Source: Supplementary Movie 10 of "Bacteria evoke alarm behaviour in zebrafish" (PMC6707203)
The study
Injured fish release an alarm substance that frightens their shoal. The authors ask where it comes from, looking at mucus, bacteria and the cells of the skin, including large epidermal cells called club cells. They combine imaging of the skin, tests of behaviour and calcium imaging of the olfactory system.

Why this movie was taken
It documents a transgenic line used in the skin imaging, actb2:LIFEACT-GFP (e114). It is a time-lapse of the skin of an adult fish; no wound or treatment is mentioned. Lifeact-GFP binds filamentous actin, so the single grey channel shows actin in cells that express the reporter; cells without it are dark. One panel, 512 by 512 pixels, 45 frames. The printed clock is in min:sec, from 00:00 to 44:00, so about 1 min per frame. No scale is given, nor whether frames are single planes or projections. A black margin at the edge of some frames contains no image data.

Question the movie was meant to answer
Which cells of the adult skin carry the reporter, what shapes and sizes do they have, and what do they do over time?

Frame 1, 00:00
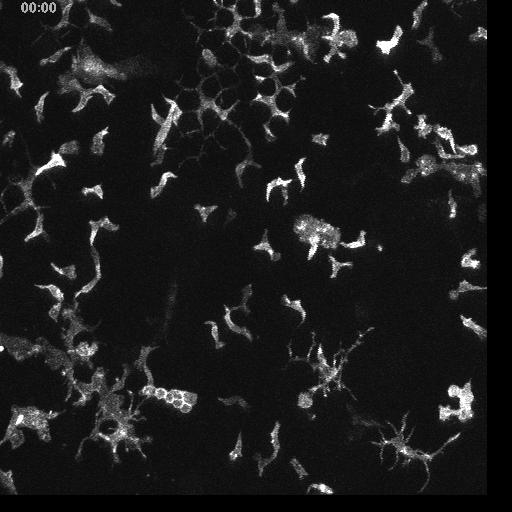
The adult zebrafish epidermis is a living, multilayered sheet of keratinocytes. Among them sit mucous cells and large club cells, long suspected sources of alarm substance, and immune cells patrol the gaps. Lifeact-GFP shows filamentous actin, the scaffold that holds cell shape and drives crawling, so the movie can separate settled cells from motile ones. No injury is mentioned, so this is probably resting skin.

Although actb2 is a broadly active promoter, only scattered cells carry visible reporter. The dark ground is presumably occupied by unlabelled epithelium rather than empty. Most labelled cells are small, bent, forked or three-pointed, as if moulded to the crevices between neighbours; they are probably leukocytes, and neutrophils, which take similar outlines in this skin when marked by mpx:GFP, are strong candidates. Fewer cells extend long, branched arms, resembling Langerhans cells or other macrophages. Elsewhere, thin processes wrap round dark profiles in a honeycomb. At least two dim, star-shaped bodies sit within it, their corners continuing into the strands, so branched cells may be weaving it; the profiles they enclose cannot be identified in this channel.

Broader, speckled bodies, including one with small bright cells against it, form another class; club cells are one possibility, large granular or phagocytic cells another. One elongated body is divided into actin-ringed compartments, either vacuoles within a cell or a packed cluster. One frame cannot show which cells move.

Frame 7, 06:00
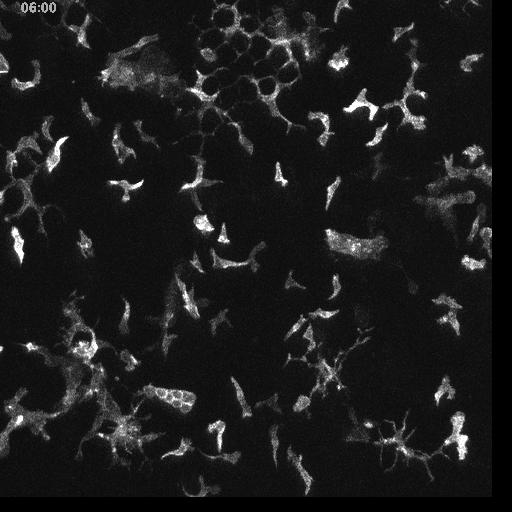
The small labelled cells are patrolling rather than resting. They change outline and position so much each minute that few can be followed with confidence, bending, forking and straightening as they go; only about a third of the moving labelled area still overlaps itself a minute later. This fits amoeboid crawling: actin pushes protrusions into narrow gaps between unlabelled keratinocytes, and myosin probably pulls the rear along. Shape and speed suit neutrophils well, but other amoeboid leukocytes would look similar.

The branched cells stay anchored and keep their main arms while some tips remodel, as expected of sentinel cells sampling their surroundings. The fine honeycomb also persists, as does the compartmented body, so its chambers are not a passing cluster.

The central speckled cell glides slowly sideways, shifting between compact and lobed forms and ending as an elongated body. Small cells repeatedly touch it, perhaps only in passing. A second broad cell near the honeycomb also advances. Such crawling weakens my club-cell suggestion for these bodies and favours large motile granular or phagocytic cells.

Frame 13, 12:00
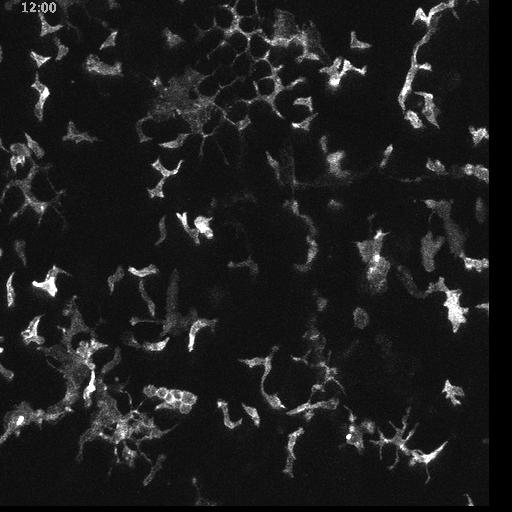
The broad speckled cells are crawling, but not all alike. The one beside the honeycomb advances steadily and now spreads over its near edge, so it is moving among cells, or in a layer just above or below them, rather than being fixed like a club cell. The central one keeps gliding until about 09:00, covering more than half its own length, then stops and reshapes in place, rounding into a lobed form before elongating across its former axis. Such reshaping probably needs fast actin turnover, which further favours a motile granular or phagocytic identity.

The small cells keep patrolling. Several briefly mould themselves round the dark profiles beside the left branched cell, then leave within a minute or two, consistent with squeezing along the same crevices; whether they exchange signals is unknown. One rounded, ruffled cell stays put as others pass, so not every compact labelled cell is travelling.

The compartmented body and honeycomb persist. The central branched cell looks sparser just as faint long strands and dim bodies come into view around it, so a small shift in depth is likelier than retraction of its arms.

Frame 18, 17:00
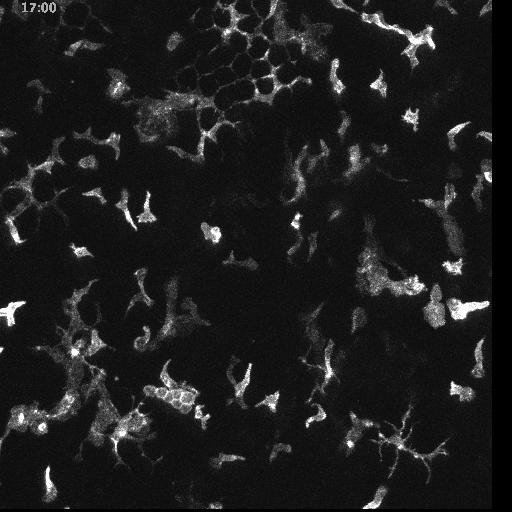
The speckled cells explore rather than march. The one beside the honeycomb stretches out and draws its body back from the edge it had spread over, leaving a thin arm reaching toward the honeycomb, so the "steady" advance I described was a reversible excursion. The central one stops turning in place from about 15:00 and pushes a broad lobe toward neighbouring labelled cells, probably by actin polymerisation at its front, although a small cell pressed against its tip may lengthen it.

The left and lower-right branched cells remain anchored while small cells run along them, but the upper-right one does not. Stretched into a long chain at 12:00, it loses or draws up its lower end by about two small-cell lengths and becomes a compact, three-pointed body by 16:00; departing visitors may account for part of this. On the left cell, successive small cells hug the arms curving around dark profiles, then depart. The lower-right cell's thick arm becomes thin once a crescent-shaped cell leaves it. Arms and travellers probably share the same crevices between keratinocytes; signalling remains unproven.

The stationary rounded cell now looks two-lobed: perhaps two touching cells, perhaps one constricted cell, with no separation to suggest completed division. The honeycomb and compartmented body persist.

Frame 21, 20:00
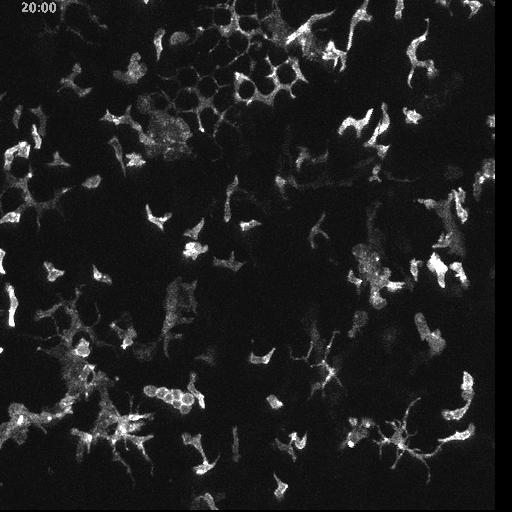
The central speckled cell changes the direction of its exploration. Its broad lobe lasts to 18:00, narrows to a thin arm by 19:00 and is a short stub by 20:00, while a new lobe grows out at an angle to it. Actin assembly has probably shifted from one front to another, although small cells at the old tip blur its true edge. The speckled cell beside the honeycomb withdraws its arm and rounds up, confirming that its excursion was reversible.

Small cells keep using the crevices. Some lie thickly along dark honeycomb profiles, so part of that outline is temporary traffic over a persistent mesh. Others run along the lower-right branched cell's arms. As one leaves the central branched cell, its fine arms stand out, so departing travellers could also explain the thinning I noted at 12:00.

The rounded cell I called stationary has now shifted by about its own width, so it was only pausing. The compartmented body keeps its chambers.

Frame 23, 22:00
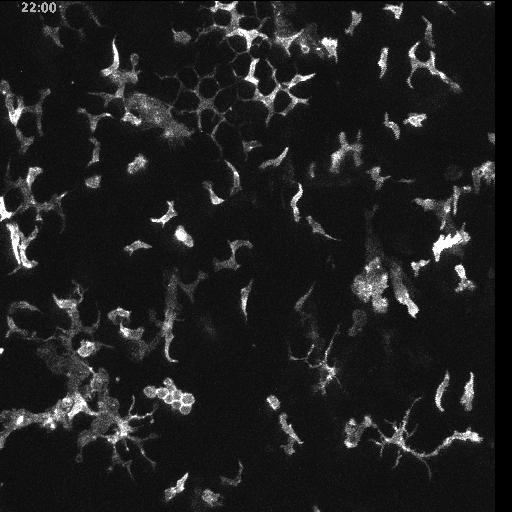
The speckled cell beside the honeycomb repolarises and sets out again. Having rounded up by 20:00, it grows a lobe at 21:00, and by 22:00 is a long body with a broad front fringed by fine spikes, probably actin-bundled protrusions probing the next crevice. Rounding was therefore a pause between excursions. The central speckled cell instead pulls into a compact, multilobed form, with an elongated labelled cell newly alongside it.

Small cells keep making brief contacts. Two near the middle left are touching at 21:00 and apart by 22:00, so at least some encounters last only a minute or two. Others line up side by side below the left branched cell, as if sharing one gap.

The lower-left branched cell's arms look thinner as small cells leave them, supporting traffic rather than arm retraction. The compartmented body keeps its chambers but gains a small bump, either a shifted compartment or a passing cell.

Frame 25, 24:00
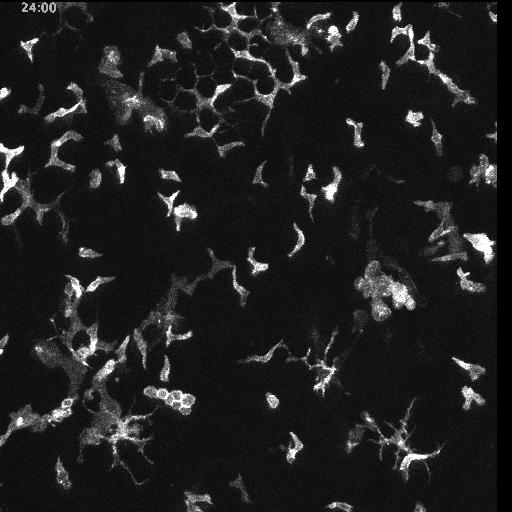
The traffic of small cells now explains much of what looked like branching. At 22:00 the lower-right branched cell seemed to own a long, thick arm; by 23:00 most of it has gone, leaving a wedge-shaped cell, and by 24:00 a bent small cell lies close to the branched cell's body. The fine arms remain, so much of that "arm" was probably a crawling leukocyte stretched along a shared crevice.

The speckled cell beside the honeycomb does not complete its new excursion. Its spiky front draws back as its body broadens into lobes, with small bright cells lying on or against it. The elongated neighbour of the central speckled cell shortens into bright knobs pressed against it. This could be close contact or overlap; neither fusion nor engulfment is demonstrated.

The compartmented body loses its bump but keeps its chambers, favouring a passing cell over a lasting rearrangement.

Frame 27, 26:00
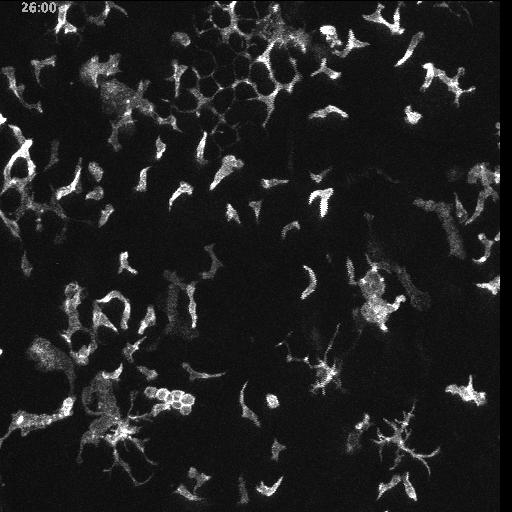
The small patrolling cells pass close to larger labelled cells without lasting attachment. The bright knobs against the central speckled cell shrink by 25:00 to a short bright-tipped arm, and by 26:00 the body is two rounded masses joined by a waist. This favours contact or overlap over engulfment, though the fate of each knob cannot be followed. Near the right edge, spiky cells lying across a dim broad cell largely clear, leaving a smooth elongated body, so its jagged outline was mostly visitors.

Small cells also mould round unlabelled ones: one curls into a near-complete ring at 25:00 and is gone by 26:00, while bright cells close round a dark profile beside the left branched cell. The speckled cell beside the honeycomb reshapes its lobes with little net travel.

The lower-right branched cell keeps its fine arm after the bent cell leaves, confirming a separate traveller. The compartmented body is unchanged. Comb-like edges at 26:00 are probably scan motion, not filopodia.

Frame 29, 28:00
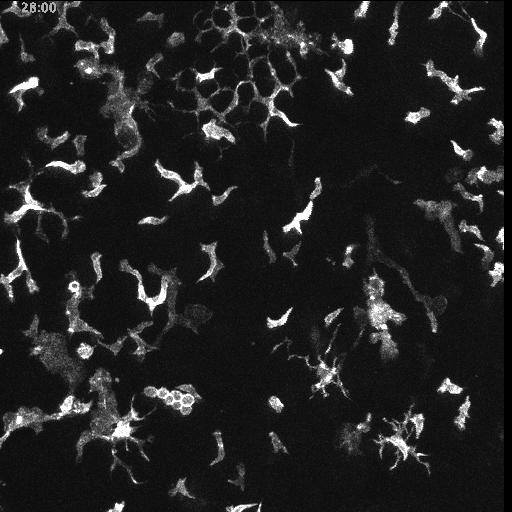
The large speckled cells extend again, reaching into spaces they had not occupied. The one beside the honeycomb pushes a lobe away from its body by 27:00, and by 28:00 a slender, curved extension partly wraps a dim round profile. It may be a protrusion following a neighbour's edge, but a small cell lying along it could supply part of that outline; engulfment is not shown. The central speckled cell goes from two masses to a chain with a new terminal lobe, pointing toward the central branched cell. Near the lower left, a dim rounded cell broadens toward where its thin tail had been, as if its body were flowing into that path.

The left branched cell's bright ring opens as small cells shift off it, leaving finer arms, so that enclosure was partly traffic. A forked small cell straightens and ends up in line with a neighbour, perhaps following the same crevice. The compartmented body keeps its chambers while visitors at its edge change.

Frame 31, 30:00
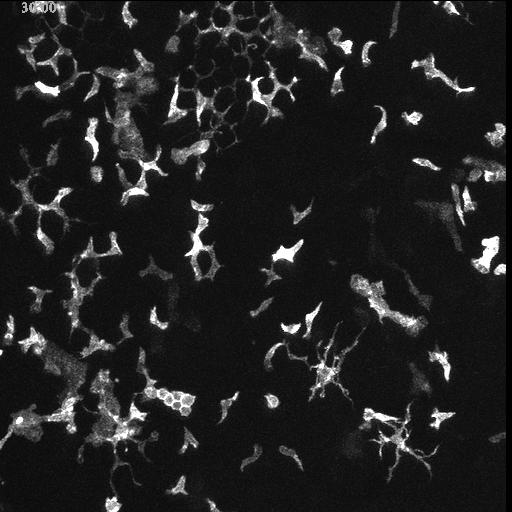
The large speckled cells turn from probing to moving their bodies. The one beside the honeycomb straightens its curved extension by 29:00. By 30:00 its broad body fills the area of the dim round profile I described at 28:00, so that profile was probably part of this cell or lay just above or below it. The central speckled cell abandons the lobe aimed at the central branched cell, pulls together at 29:00 and grows a long lobe at an angle by 30:00, probably as actin assembly shifts to a new front.

Small cells in single file near the middle of the tissue end beside a closed ring around a dark profile, and others outline a second one above the lower-left speckled cells. They probably mould to unlabelled epithelial cells as they pass.

The central branched cell's long arms show clearly again, so its sparser look at 12:00 was not lasting arm loss. Several dim bodies fade together, more likely a slight focus shift than actin loss. The compartmented body keeps its chambers.

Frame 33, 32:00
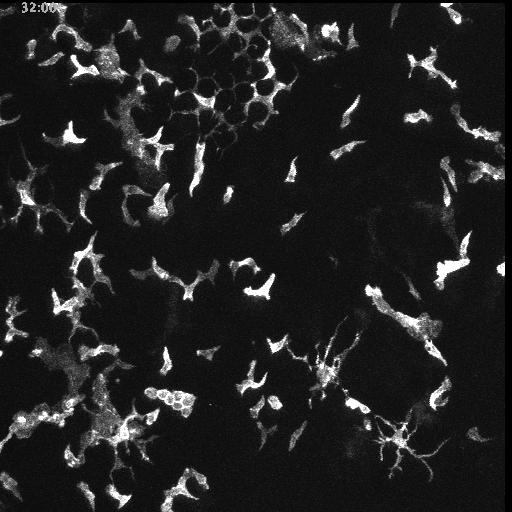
The central speckled cell now commits to the direction it chose at 30:00. Its body collects at the leading end, while the opposite end thins into a bright-tipped tail that draws forward. This suggests actin protrusion at the front and probably myosin contraction behind, so extension turns into modest net travel. A small cell ends against its front, with no sign of capture.

A smaller, smooth labelled cell below the honeycomb appears to move off quickly, turning upright at 31:00 and reaching a new site by 32:00, although its identity between frames is only probable. The closed ring near the middle is gone by 31:00, supporting crawling cells moulded briefly round an unlabelled neighbour.

Near the lower left, a speckled body goes from one bright spot to a string of rounded knobs. These could be lobes, attached cells or internal material; engulfment is unproven.

The compartmented body keeps its chambers after losing the thin extension at its end, which was probably another visitor.

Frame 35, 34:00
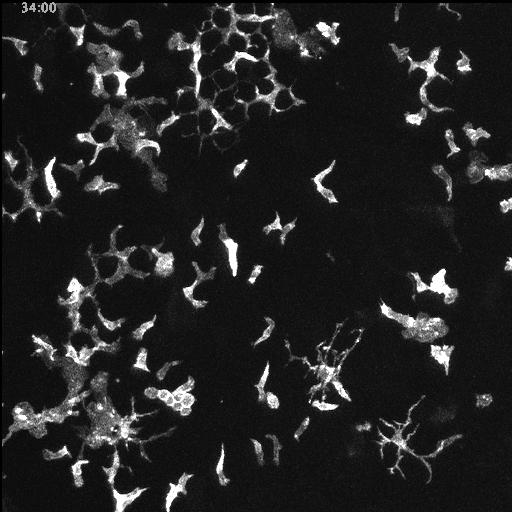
The small patrolling cells keep using structures that other cells leave in place. One long cell below the honeycomb slides up into it by 33:00, covering a thin strand that is exposed again at 34:00, so bright traffic and persistent mesh are separable. Another approaches the lower-right branched cell and lines up with its long arm, thickening the arm's end by 34:00; this apparent growth is probably a traveller. Separate cells below and left of centre become an openwork around dark profiles, probably by fitting between the same unlabelled neighbours.

The central speckled cell stalls. Its tail shortens while the body rounds up with almost no advance, as if rear contraction outpaced frontal protrusion. The small cell at its front separates intact, which argues against capture.

The speckled cell beside the honeycomb extends a rounded lobe at 33:00, then a slender neck ending in a knob, probably probing a narrow space. The compartmented body keeps its chambers beneath a new visitor.

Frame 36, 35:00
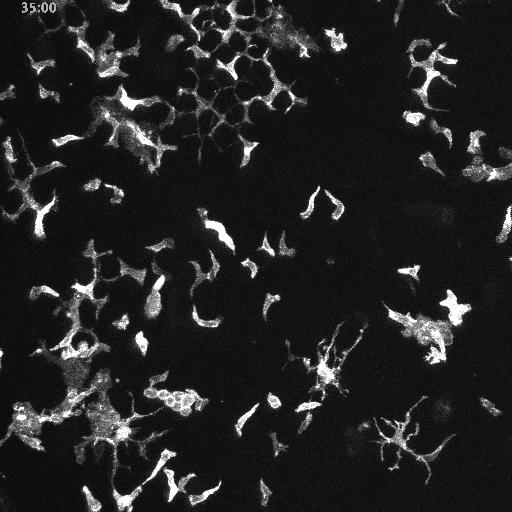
The small patrolling cells disperse from shapes they had built together. The openwork left of centre breaks up within a minute, leaving a three-pointed cell and a thin arc along one dark profile; this supports separate cells fitted round the same unlabelled neighbours. Nearby, a forked figure resolves into an upper pair and a lower crescent, still tracing one curved path. A V-shaped figure near the middle is replaced by two slim cells; contact followed by separation is likelier than division, though a newcomer is possible.

Traffic also shifts on anchored cells. Visitors leave the central branched cell, exposing its fine arms, while the upper-right branched cell gains a near-closed loop, perhaps as a small cell joins it.

The speckled cell beside the honeycomb loses its slender neck and knob, so that probe was brief. The central speckled cell, whose travel has brought it above the lower-right branched cell, keeps its tail pointing back along its path but spreads its rounded body into a ragged outline with a small cell against it, as if stalling has turned into probing on several fronts. Overlap is possible, and capture is not shown. The compartmented body keeps its chambers.

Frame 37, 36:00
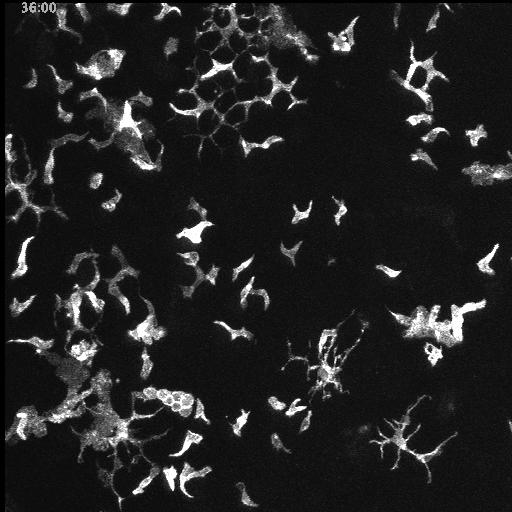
The small cells are again travelling past larger cells and reshaping as they go. On the left branched cell, the bright forked visitor leaves its lower arm and a long cell appears just below, probably the same one, while fine arms remain behind. The central branched cell gains a narrow loop along one arm, more likely a visitor than a minute's new growth.

The speckled cell above the lower-right branched cell becomes lobed and finger-edged. A small cell at its lower margin now lies apart, intact, while a bright bent cell presses along its other side; that arrival and departure favour contact over capture.

Left of centre, a smooth, drop-shaped cell gives way to a ruffled mass with a thin upward tail. It may have switched to actin-rich protrusion, or neighbouring small cells may have joined it. Nearby, a knobbed body now largely fills a ring that held one bright spot, but engulfment is not shown. The compartmented body keeps its chambers.

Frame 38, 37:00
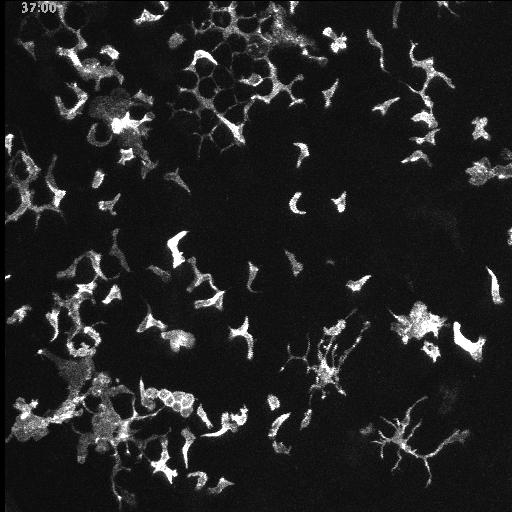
The small patrolling cells separate from larger cells they had overlapped, settling several of the uncertainties at 36:00. Left of centre, the ruffled mass resolves into a three-pointed cell carrying the thin tail and a smooth, lobed cell beside it. Overlap therefore explains that shape better than the switch to actin-rich protrusion I suggested.

The bright bent cell against the speckled cell above the lower-right branched cell now lies apart, intact. The speckled cell is left compact with a spiky, probably actin-driven margin, so its earlier long outline was partly the visitor and capture is again unsupported. On the central branched cell, the narrow loop gives way to a compact body near an arm's end, exposing fine parallel arms; the upper-right branched cell's loop opens too. Both fit passing traffic over lasting arms.

The ring filled at 36:00 is largely hollow again, so that occupancy was brief. The compartmented body keeps its chambers, with a slender visitor at one end.

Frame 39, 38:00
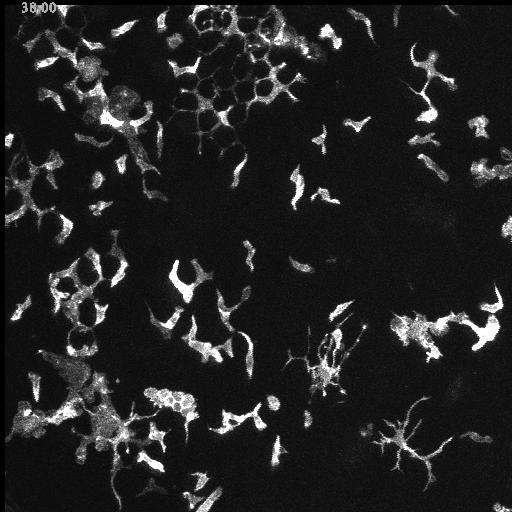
The small patrolling cells leave, join and rejoin larger neighbours within a minute. The thickened end of the lower-right branched cell's long arm has come away as a separate slender cell beyond a finer tip, confirming that the apparent growth at 34:00 was a traveller. Likewise, a long cell slips off the honeycomb's lower edge, exposing thin strands.

Left of centre, a bright bent cell moves down beside a dimmer forked one, and together they cup a dark profile, probably an unlabelled epithelial cell. The smooth, lobed cell is replaced by a jagged, pronged mass. It may have sent out actin-rich protrusions, but I cannot exclude overlapping cells here, as at 36:00.

The speckled cell above the lower-right branched cell is again joined by a bridge to a bright bent cell, probably the one just separated, and now also meets the small cell below. Repeated contact or overlap fits better than capture. The compartmented body keeps its chambers as a visitor leaves one end and a tailed cell appears at the other.

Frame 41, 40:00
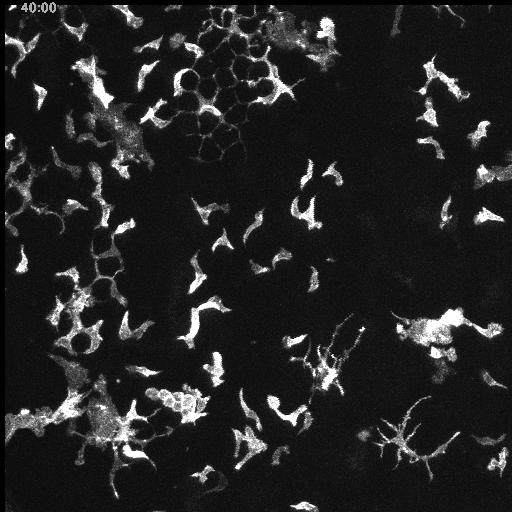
An anchored labelled cell and its visitors together redraw a small honeycomb. Above the lower-left speckled cells, the openwork thins by 39:00 to a central body with a thin upward strand and a ring still closed below it, as bright cells leave. By 40:00 a ladder of fine processes and brighter cells again encloses dark profiles there. The body and lower ring persist while the bright parts change, so this looks like a resident cell with actin-rich extensions threaded between unlabelled cells, thickened by traffic, rather than a new mesh built in minutes. The larger honeycomb, with its star-shaped bodies, may be the same arrangement rather than the keratinocytes' own actin.

Between the honeycomb and the left branched cell, a speckled body changes from rounded lobes with a thin tail to a broad mass lying along the tail's path, as if cytoplasm had flowed into it.

The bright cell bridged to the speckled cell above the lower-right branched cell now largely overlaps it, trailing a knobbed tail; capture remains unproven. The upper-right branched cell loses its hooked arm and most of its lower arm, so it still remodels, unless those arms were visitors. The compartmented body keeps its chambers beneath a ruffled neighbour.

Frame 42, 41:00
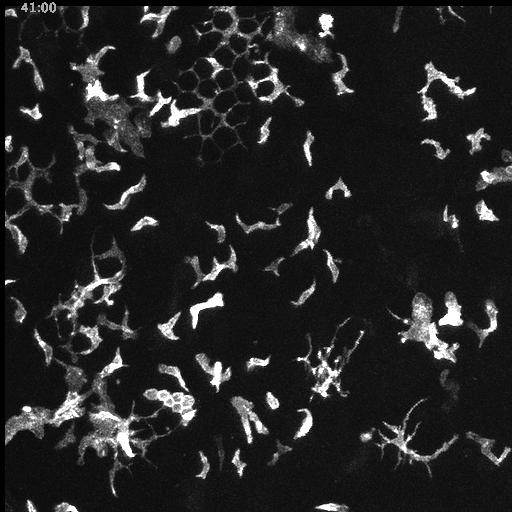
The large speckled cells shed overlapping small cells while they reshape. Above the lower-right branched cell, the bright mass that lay over the speckled cell now stands apart, intact, and its knobbed tail is a separate curved cell, so close contact or overlap again fits better than capture. The uncovered speckled cell shows a smooth, rounded lobe on the side away from the branched cell, perhaps a pressure-driven bulge rather than an actin-spiked front. Other bright cells still overlap its lower side.

In the ladder at the left, fine strands still enclose one dark profile, but the lower rung is thick and bright and the profile beneath has lost its outline, so the ladder probably combines thin extensions with passing cells. Within the honeycomb, a bright arc leaves one profile and exposes a complete thin outline.

The upper-right branched cell regains an arch as its end meets the small cell below, supporting visitors over lost arms. The compartmented body loses its ruffled neighbour; its chambers remain sharply outlined.

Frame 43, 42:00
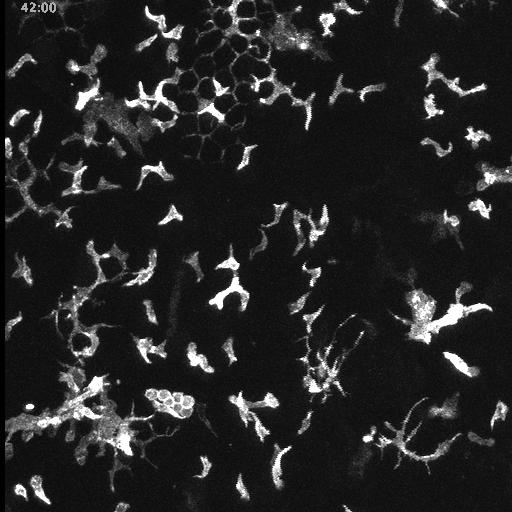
The small patrolling cells regroup along shared routes again, and their separations show which outlines were composite. Left of centre, the pronged mass resolves into a dim cell left almost in place and a bright three-pointed one. The brightest bent cell nearby becomes forked and now nearly touches the latter while cupping a dark profile. This supports the overlap I could not exclude at 38:00.

The upper-right branched cell's arch opens, leaving its lower limb as a separate small cell, so that limb was probably a visitor. Conversely, small cells line up beyond one arm of the central branched cell, making it look longer.

The speckled cell above the lower-right branched cell replaces its smooth lobe with a broad, angular one, while a bright, long-armed cell presses across its lower side. Renewed contact remains likelier than capture. Around the compartmented body, the bright visitor at one end is gone and a slender cell lies along its underside, perhaps the same one; the chambers stay intact.

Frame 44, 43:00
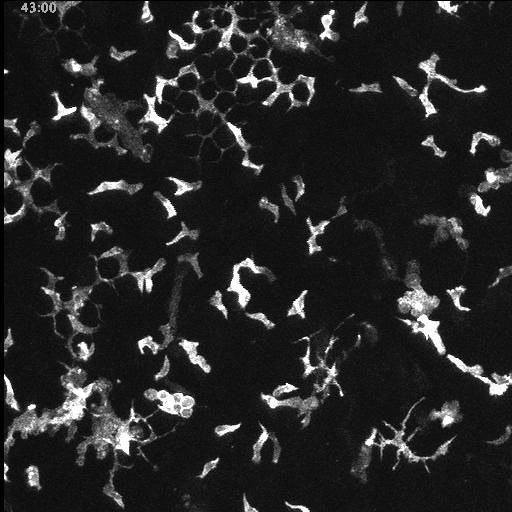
The departure of a bright visitor exposes again the honeycomb's resident architecture. A dim, star-shaped body, in view within the mesh since the start, shows clearly once more, with thin strands running from its corners around dark profiles. That it keeps its place while brighter cells come and go supports my suggestion that labelled cells weave at least part of the mesh, probably by threading dendrite-like processes between unlabelled neighbours. A bright cell, perhaps that visitor, now lies along the mesh's lower edge, in line with another. At the mesh's far side, an open limb becomes a closed ring, either by extension or by an arriving cell.

The speckled cell above the lower-right branched cell swaps its angular lobe for clustered rounded ones and a dim stalk. The bright cell's body and long arm no longer lie across its side, but a bright elongated cell still presses below, so contact shifts without demonstrated capture.

Several dim bodies brighten together, more likely a slight focus shift than new actin. The compartmented body keeps its chambers.

